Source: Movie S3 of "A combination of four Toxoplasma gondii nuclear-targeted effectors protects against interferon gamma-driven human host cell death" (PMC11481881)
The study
The authors infect human foreskin fibroblasts (HFFs) with Toxoplasma tachyzoites, with or without interferon gamma added after infection, and follow parasite egress and the fate of the infected host cells. MYR1 is part of the translocon that exports parasite effectors from the vacuole into the host cell.

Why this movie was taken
It is the condition with Compound 1 (5 µM) and no interferon gamma. Compound 1 inhibits parasite protein kinase G, which is needed for egress. The parasites are RH Δmyr1 expressing mCherry (red). SYTOX green (green) is a live-dead stain taken up by dying host cells. Brightfield (grey) shows the HFF monolayer. Single panel, widefield, 10x objective, one frame every 10 min; the printed clock runs from 5 h to 63 h, counted from infection. Compound 1 was added after 4 h of infection. A scale bar is drawn, but its length is not stated for this movie.

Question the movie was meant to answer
With Compound 1 present and no interferon gamma, what happens over time to the parasites and to the host cells they infect?

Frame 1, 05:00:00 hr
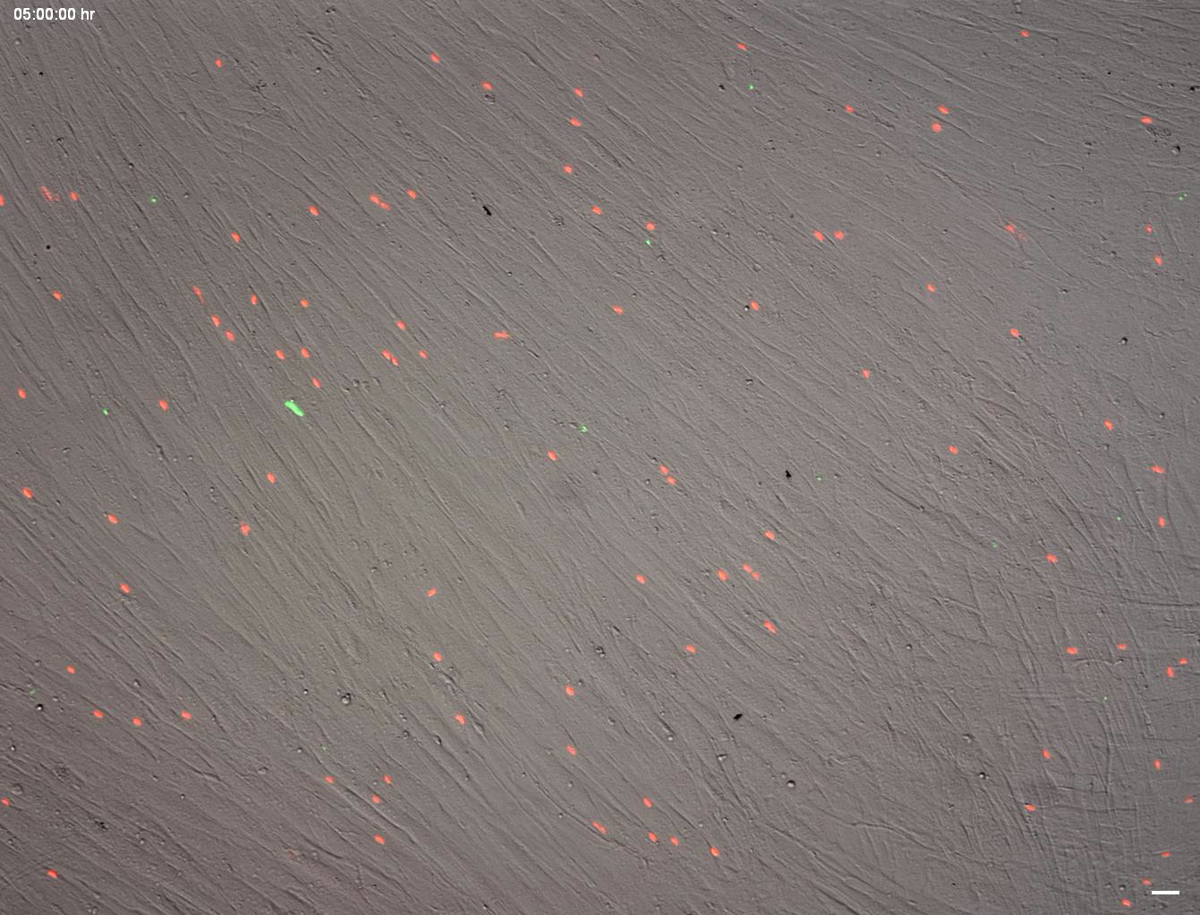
The fibroblasts form a confluent monolayer of long, aligned cells, and scattered among them are *Toxoplasma* tachyzoites, obligate intracellular parasites that live and divide inside a parasitophorous vacuole. From other work, a tachyzoite splits into two daughters roughly every 6 to 8 hours. The clonal brood normally leaves when protein kinase G drives calcium release, microneme secretion and motility, rupturing the host cell and seeding new infections; in the untreated companion movie of the same parasites, the first brood scatters at about 21 hours and many have done so by 33 hours. Compound 1, added about an hour ago, blocks that kinase, so it should hold parasites in their first host cell and stop escapees reinvading. Without MYR1, effectors that depend on this translocon cannot reach the host cytosol or nucleus. With no interferon gamma, the movie asks whether a host cell survives a growing brood that cannot leave.

At 5 hours the infection is young and sparse: mCherry marks a little under a hundred small, separate spots, each probably a vacuole with one or two parasites, though 10x cannot count them. Most fibroblasts appear uninfected. The monolayer is intact, and SYTOX, which stains nucleic acid only where membranes are breached, labels one larger elongated body and a few specks. These mostly lie apart from mCherry, so they are probably earlier-dead cells or debris rather than infection-induced death.

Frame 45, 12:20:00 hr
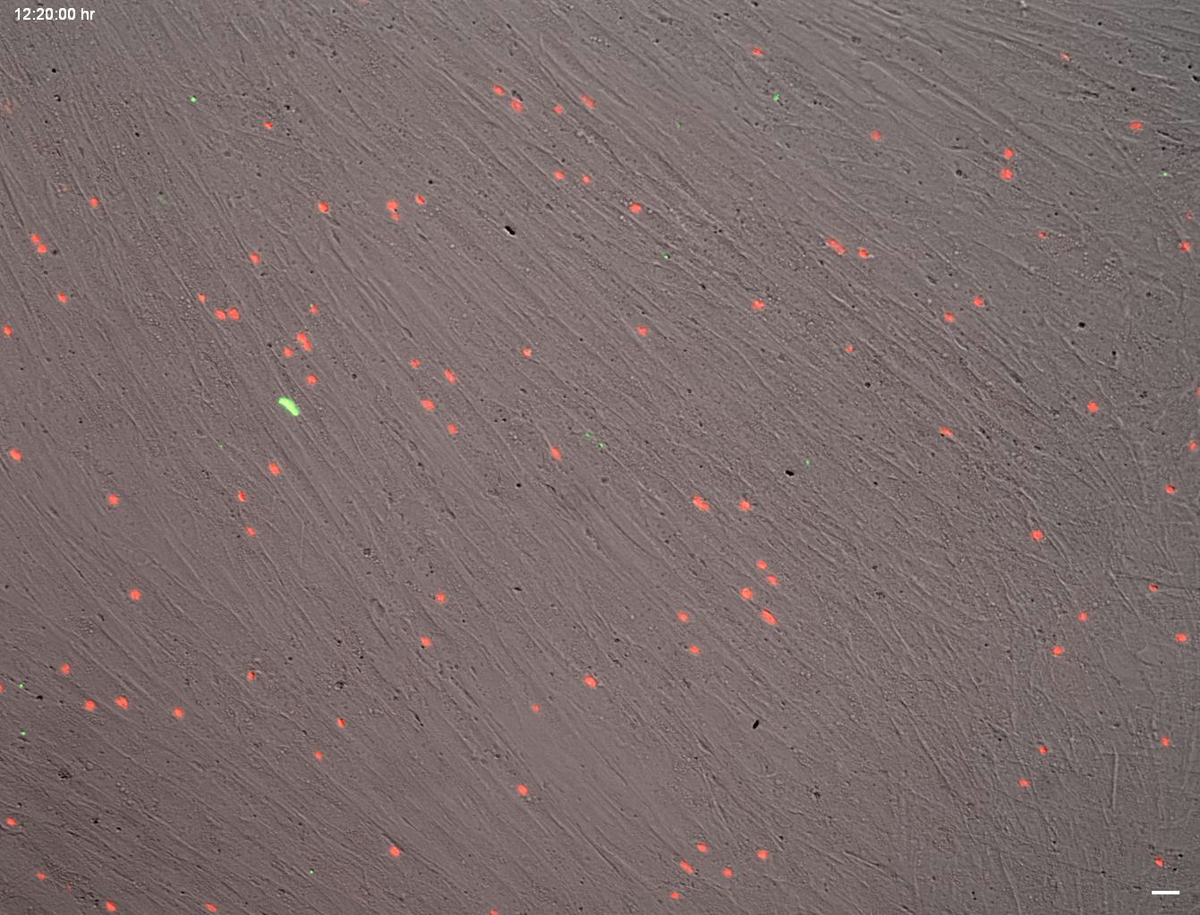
The parasites stay inside living host cells and grow, but slowly. Over seven hours most mCherry spots become slightly larger and rounder while their number stays at about 95, as expected if each brood grows within its original vacuole. The total mCherry area rises by about a third, which allows roughly one round of division; in the untreated companion movie it rises by more than four-fifths over the same hours. Loss of protein kinase G by itself does not slow replication (PMC5414004), but Compound 1 also acts on other kinases and is reported to reduce parasite division by changing the fibroblast (PMC5507683), so the drug is probably slowing growth as well as blocking egress. Individual parasites cannot be resolved, and a focus shift could affect the apparent size.

Most vacuoles drift slowly over hours, probably carried by crawling fibroblasts. One small, compact mCherry body behaves differently: between about 6:00 and 10:20 it crosses the monolayer, moving a few of its own widths per frame without growing. Similar bodies appear in the untreated companion movie, so this is not a drug effect; it may be a parasite carried by a motile cell or on the monolayer's surface, although short bouts of gliding between frames cannot be excluded.

The host cells tolerate this early growth: the monolayer remains continuous, no mCherry-positive vacuole gains clear SYTOX signal, and the elongated SYTOX-positive body stays nearly in place, supporting the reading that it was already dead.

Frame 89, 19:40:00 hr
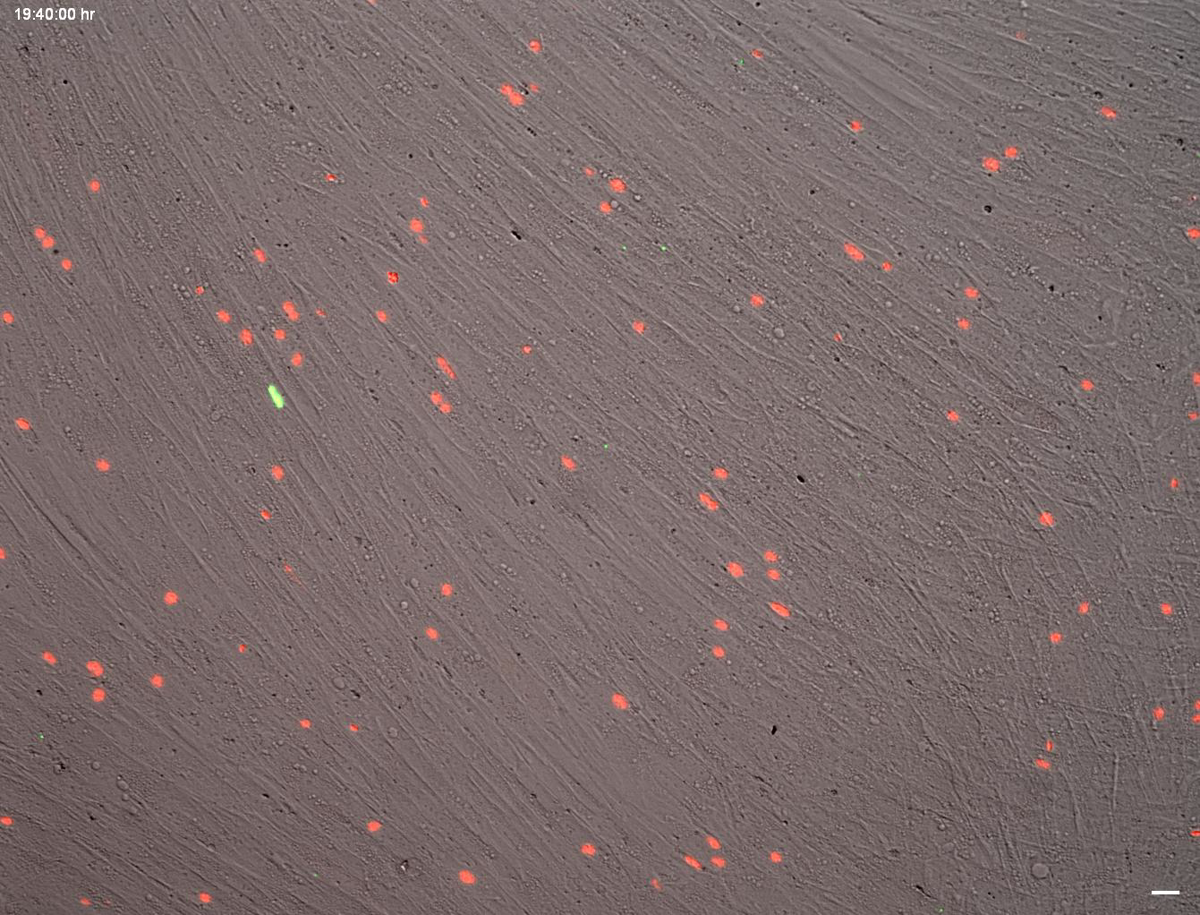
The parasites keep multiplying inside living fibroblasts, but their growth is becoming uneven and falls further behind the untreated infection. Most mCherry-positive vacuoles are somewhat larger, several of them oval or lobed, and none bursts into a spray of separate parasites. Their number stays roughly steady, so many broods are probably adding another round of division in place; total mCherry area rises by about two-fifths, whereas it more than doubles over the same hours in the untreated companion movie. Egress has not begun there either, so this does not yet test Compound 1's block on escape.

A minority of vacuoles stay small, and one below the SYTOX-positive body shrinks and dims over several hours to a faint, ragged streak, with no SYTOX signal. This parasite may be failing or being degraded within a surviving host, although drift out of focus could also dim it.

The monolayer stays continuous and keeps carrying vacuoles along. More round, vesicle-like bodies are visible across it, perhaps host vacuoles or droplets, or simply a focus change. The SYTOX-positive body folds at about 14:30 and then turns, probably a dead remnant moved by the live cells around it.

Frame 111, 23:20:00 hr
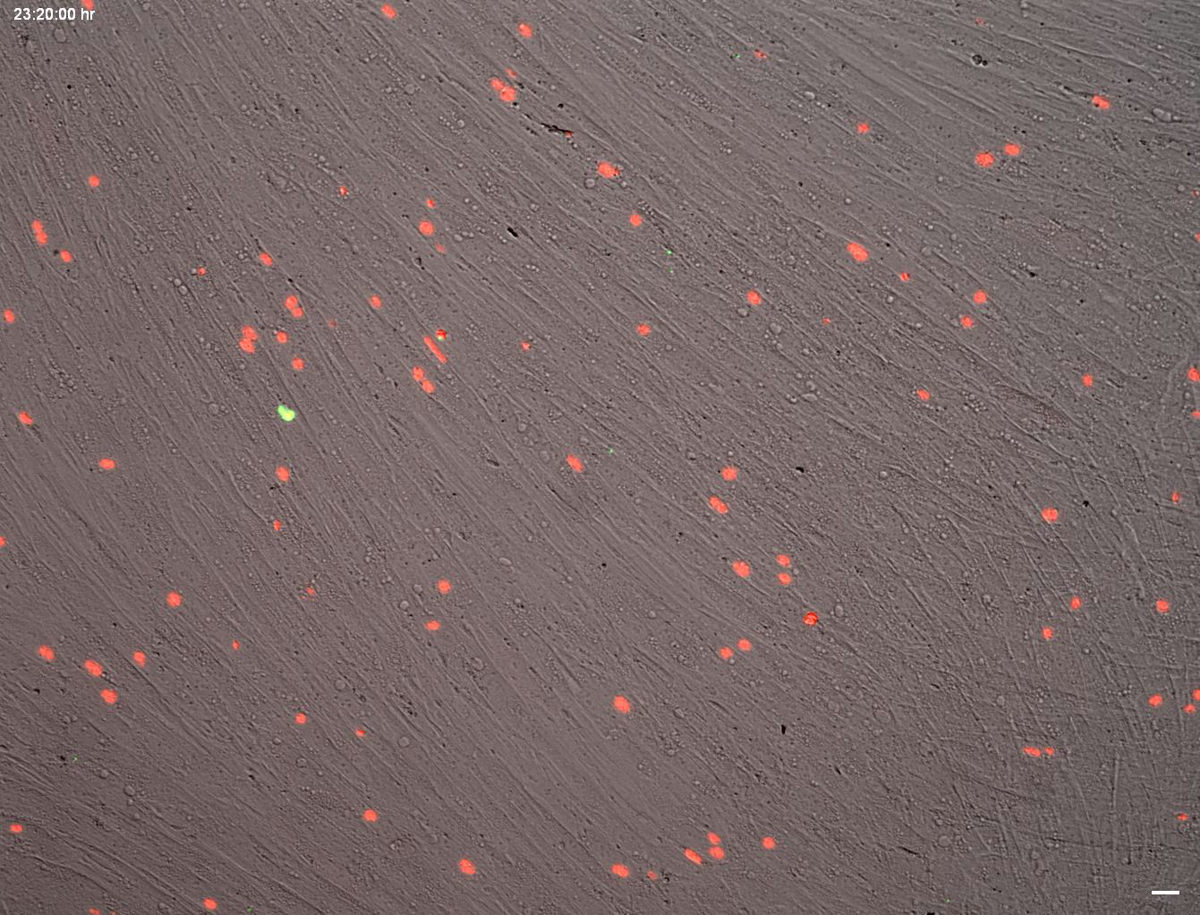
The first infected host cells now appear to be dying, while most remain alive with their vacuoles intact. One mCherry-positive vacuole near the elongated vacuole and its paired neighbours was already compact and dark-edged at 19:40. A small SYTOX signal appears beside it by about 20:50 and stays as it moves, so shrinkage came before detectable membrane failure. SYTOX could be marking condensed host DNA or the parasites themselves. Around 22:10 a second vacuole, previously elongated, abruptly becomes a dense round body without clear SYTOX, perhaps because its host has contracted but not yet leaked.

Neither event scatters parasites, so this looks like collapse around a retained brood rather than egress. With no interferon gamma, the cause is unclear: it could be infection stress, perhaps worsened by losing MYR1-dependent effectors, or sporadic fibroblast death. A dark, shrivelled strand that appears near the top may be another contracting cell, without obvious SYTOX.

Elsewhere vacuoles slowly enlarge, and the monolayer stays continuous.

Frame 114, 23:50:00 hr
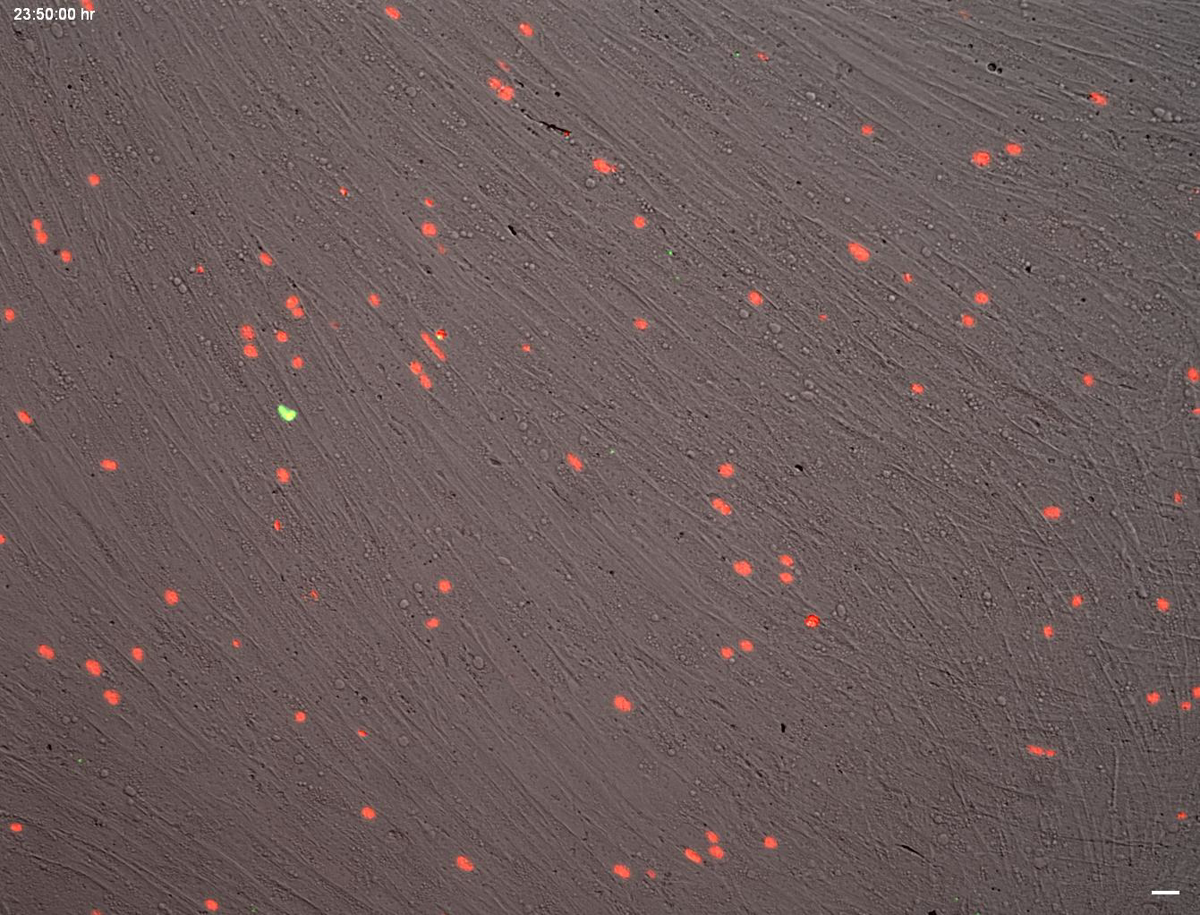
The infected monolayer is essentially unchanged over this half hour: the parasites stay in their vacuoles, and no further host cell clearly becomes SYTOX-positive. Individual mCherry-positive vacuoles can be followed throughout with only slight drift, and none scatters. Thirty minutes is too short to show growth when a division takes several hours.

The two collapsed sites persist without spreading. The compact vacuole beside the elongated one keeps its small SYTOX signal, while the recently rounded, dense body still has no clear SYTOX. Its host, if contracted, has therefore probably not yet leaked, so rounding can precede detectable membrane failure by well over an hour.

The dark strand near the top carries a small mCherry spot at its end, making an infected, contracting host more likely than I suggested, although chance overlap remains possible. Neighbouring fibroblasts stay spread, so these losses look isolated.

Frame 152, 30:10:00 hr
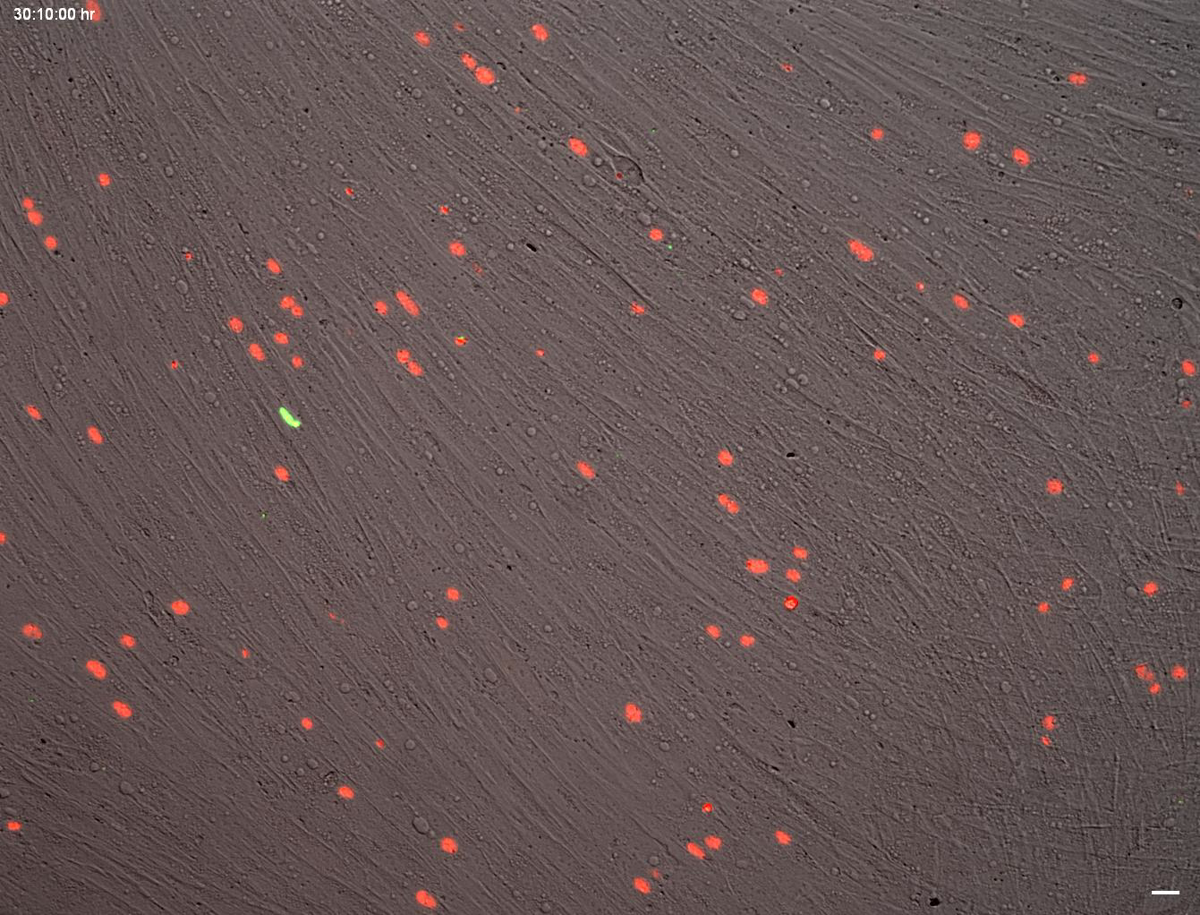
The parasites keep growing inside retained vacuoles, and most host fibroblasts still tolerate them. Over six hours many mCherry-positive vacuoles enlarge slightly, and none scatters into single parasites, although the untreated companion movie already shows repeated egress by now. The elongated vacuole becomes a plump oval between about 28:50 and 29:50 without losing mCherry, perhaps because its host changed shape and stopped squeezing it.

A few infections do fail. A small, compact vacuole below the long SYTOX-positive body loses its mCherry abruptly, between 27:50 and 28:00, and a SYTOX speck appears at the same place by 28:30. Loss of mCherry before SYTOX staining suggests that the parasite lysed and its exposed nucleic acid then took up the stain, although detachment is possible. Near the bottom, one of three clustered vacuoles contracts into a dense, dark-edged body between 24:50 and 25:10 without clear SYTOX. The dense body noted earlier is still SYTOX-negative about eight hours after rounding, which weakens my reading of a dying host.

The dark strand vanishes by 24:30 without obvious SYTOX, leaving its small mCherry spot behind, so its host may have detached or re-spread. Another small mCherry body travels across the fibroblast alignment over hours without growing, far slower than sustained gliding, so it is probably carried passively.

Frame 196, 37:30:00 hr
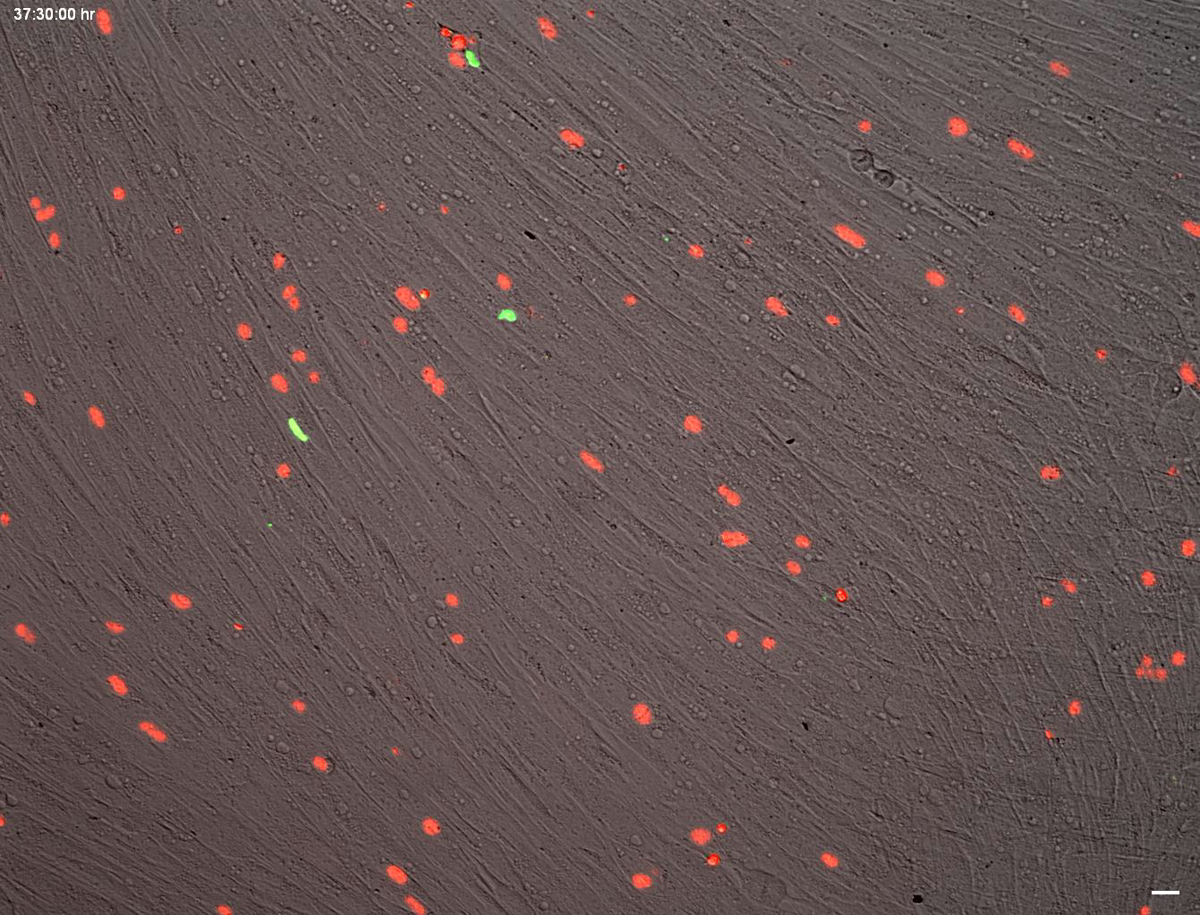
A few infected host cells now die outright, while the rest still contain their growing broods. Near the top, separate vacuoles draw together over the hours before 35:00, when two of them become dark-edged and compact while a third beside them stays smooth. A SYTOX body begins to appear beside them at 35:30 and is bright by 35:40, so the host contracted first and its membrane failed within about 40 minutes. SYTOX lies next to mCherry rather than over it, suggesting the host nucleus is stained. The compacted broods stay in place, unlike egress.

Mid-field, a cell rounds up at 33:50 beside a small mCherry spot. The spot loses almost all its mCherry by 34:00 to 34:10, before any stain enters; faint SYTOX then appears nearby at 34:50 and becomes a bright body by 35:30. The order suggests that the parasites lysed or were shed as the cell collapsed and the host nucleus became permeable later. A faint mCherry residue with some SYTOX remains, and no new vacuoles appear around it. Paired, rounded, mCherry-negative cells elsewhere are probably fibroblasts in mitosis.

The dense body gains a thin SYTOX trace beside it from about 31:50, which partly revives my dying-host reading. In the cluster near the bottom, a second vacuole contracts into a dense body by 34:50, still without SYTOX. Most vacuoles enlarge modestly in a continuous monolayer.

